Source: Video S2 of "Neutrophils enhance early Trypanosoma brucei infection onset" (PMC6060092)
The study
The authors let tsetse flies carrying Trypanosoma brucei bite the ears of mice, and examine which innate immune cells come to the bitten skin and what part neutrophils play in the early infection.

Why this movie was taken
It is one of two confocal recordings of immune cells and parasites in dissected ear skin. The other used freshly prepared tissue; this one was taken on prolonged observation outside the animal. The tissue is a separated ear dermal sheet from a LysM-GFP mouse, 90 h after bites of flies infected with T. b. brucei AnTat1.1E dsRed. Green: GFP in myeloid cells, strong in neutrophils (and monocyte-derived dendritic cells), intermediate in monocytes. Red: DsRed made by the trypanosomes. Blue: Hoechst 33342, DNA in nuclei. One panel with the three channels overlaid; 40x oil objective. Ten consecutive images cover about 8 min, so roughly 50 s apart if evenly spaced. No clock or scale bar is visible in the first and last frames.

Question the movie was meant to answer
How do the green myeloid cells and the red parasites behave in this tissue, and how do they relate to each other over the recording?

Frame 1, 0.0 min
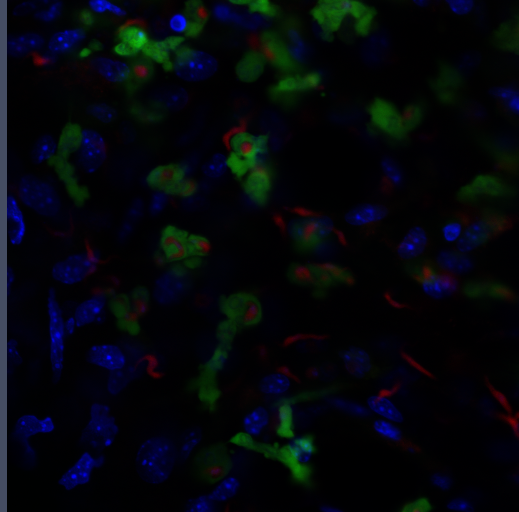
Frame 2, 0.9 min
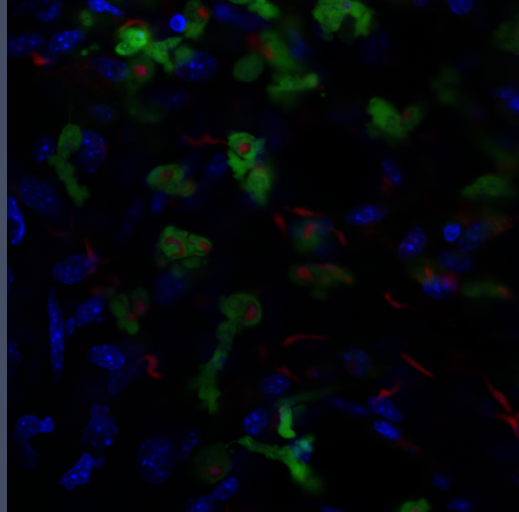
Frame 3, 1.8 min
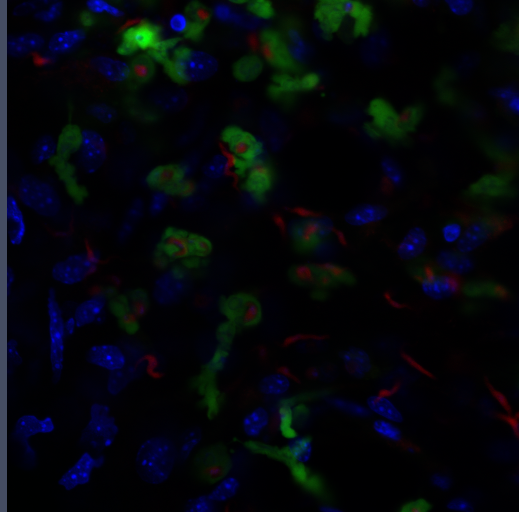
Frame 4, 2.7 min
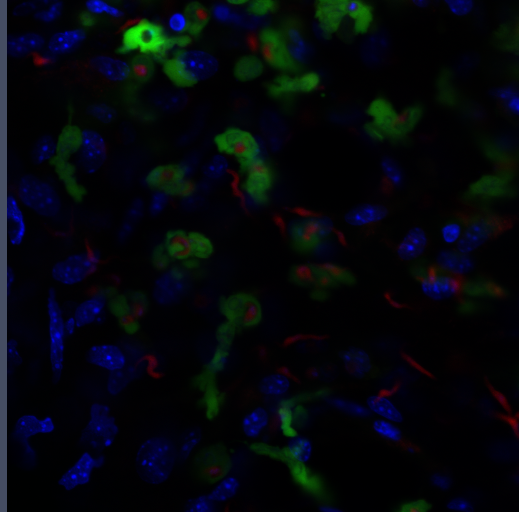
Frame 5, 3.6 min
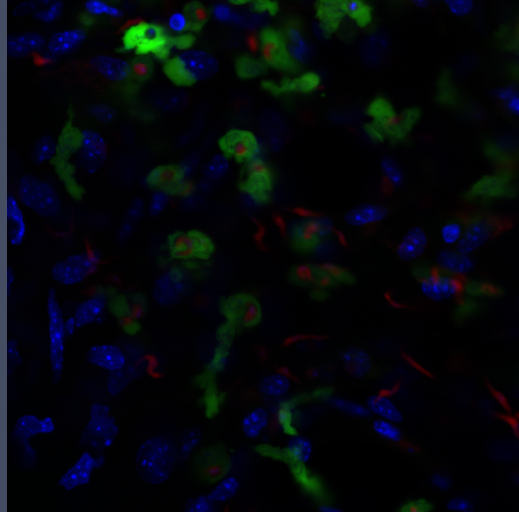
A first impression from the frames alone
Uptake-like events involve only parasites that have stopped swimming, while the one swimmer touches phagocytes and leaves. Frames: one wavy DsRed parasite changes posture and place, touches a cargo-bearing GFP cell in frames 1-3, leaves by frames 4-5, and contacts a second in frames 7-10 with no cup forming. The three parasites that become ringed, flanked or rounded beside GFP cells show no swimming first. Knowledge: flagellar motility can clear surface antibody and break contacts. Inference: loss of motility or viability may be what makes a parasite capturable, so phagocytes would clear failing parasites rather than control live ones. The sample is one swimmer and three candidates, and linking the swimmer between frames assumes one parasite.

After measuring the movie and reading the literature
One swimming trynanosome stays free; still ones enclosed
In one aged piece of mouse ear skin, the single parasite still swimming touched two immune cells and stayed free during the film, while the one parasite clearly being enclosed was not seen to swim, in line with what the authors already reported from this recording.

What the movie cannot test comes first. There is one swimmer, no depth series, no viability dye and about 50 s between images, so whether loss of swimming causes capture is untested.

African trypanosomes live outside cells and swim constantly. The first reader proposed that in this aged ear explant only parasites that had stopped swimming were taken up, while the one swimmer touched phagocytes and left.

The swimmer is real. Of 45 red objects in frame 1, it alone clearly changes place and posture by the next frame, and it can be followed through all ten. It touches a GFP cell that already holds cargo in frames 1-3 and has left by frame 5. In frames 7-10 it lies beside a dim second cell, in contact at a low green threshold but not at a higher one. No cup forms, but the film ends there. Leaving is therefore seen in one of two contacts.

Of three uptake candidates, one is convincing: at top right, a red body at a GFP cell's edge curls into a ringed compartment. It had begun before frame 1. A second is only flanked by green, and a third rounds up without gaining green around it. None has a known swimming history. One immobile parasite touches a bright GFP cell in all ten frames without being enclosed, so stillness alone does not ensure uptake in eight minutes.

Video S1, of fresh tissue, is the control. Parasites there nearly all move and touch GFP cells as often, yet only 0-3 of 49-63 red objects per frame are ringed by green, against 5-8 of 41-45 in the aged tissue. The gap narrows at the highest green threshold, and the few ringed objects in S1 could be overlap or real cargo. Tissue age and brightness differ too.

The best explanation is that parasites failing in the dish are retained and eaten by active phagocytes, while swimmers break contact. Death, surface signals or time in culture could equally be the trigger. The antibody-clearing mechanism is doubtful: a motility mutant clears antibody normally, though slower clearance raises uptake in another system.

This is not new. The abstract says engulfment was restricted to parasites with reduced motility/viability; the Results cite this movie for it, and Figure 3B is the same field. Figures S3 and S4 show little uptake in blood. A zebrafish paper says the same of motile T. carassii. One detail: a parasite marked 'free living' in Figure 3B never moves in the movie.

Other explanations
1. Death or surface change makes the parasite edible and immobility is only a marker. Same predictions here; not excluded. About 0.45.

2. Small numbers: with 1 swimmer among 45 red objects, any uptake in S2 would involve a non-swimmer. True within S2; S1, with many motile contacts and few ringed objects, weakens it as the sole account. About 0.15.

3. Overlap or focus change mistaken for uptake. Likely for (c), possible for (b), unlikely for (a), where a ring forms inside the cell.

4. Time in the dish activates phagocytes or lets cargo accumulate regardless of motility. Not excluded by S1 against S2; about 0.2 as a contributor.

5. Identity swap of the swimmer. Unlikely: one matching object in each of 10 frames.

6. Swimming clears surface antibody. Untested here. At 90 h after a first bite specific antibody should be low (inference), and a motility mutant clears VSG-antibody normally; slower clearance does raise uptake in another system.

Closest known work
Nearest: PMC6060092 (source; opened): the same claim from the same movie. Left over: only the single-parasite contact history and the uneaten immobile parasite.

PMC8238505 (opened): zebrafish, T. carassii; states motile parasites cannot be engulfed by any innate immune cell (Video 7), citing the source. Same claim, other host and parasite, in vivo.

PMC5125712 (opened): VSG-synthesis block changes motility, slows antibody clearance (39 to 99 s in G2/M) and raises macrophage uptake only with antibody. In vitro; cells still swim.

PMC6002391 (opened): motility-defective LC1 mutant infects B-cell-deficient but not normal mice, and clears VSG-antibody normally. Passages read do not image phagocytosis.

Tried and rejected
Drift, bleaching, red saturation, repeated frames: rejected. Identity swap of the swimmer: rejected. Candidate (c) as engulfment: rejected.

Persistent red in GFP (275 px in S2 against 7 px in S1) was dropped as main evidence: it needs cargo to stay at one pixel, so it undercounts moving cells in S1. Replaced by a per-frame GFP-ring count, which does find the visible cargo in S2; it is 11-15 against 1-4 at green >15, 5-8 against 0-3 at >25, 2-4 against 0-3 at >40, so the gap narrows at the highest threshold. Total red area in GFP also failed as a measure (overlap).

The three parasites round a central GFP cell were first used as uneaten contacts; withdrawn, since they do not touch it.

Uptake per contact as a statistic: too few events.

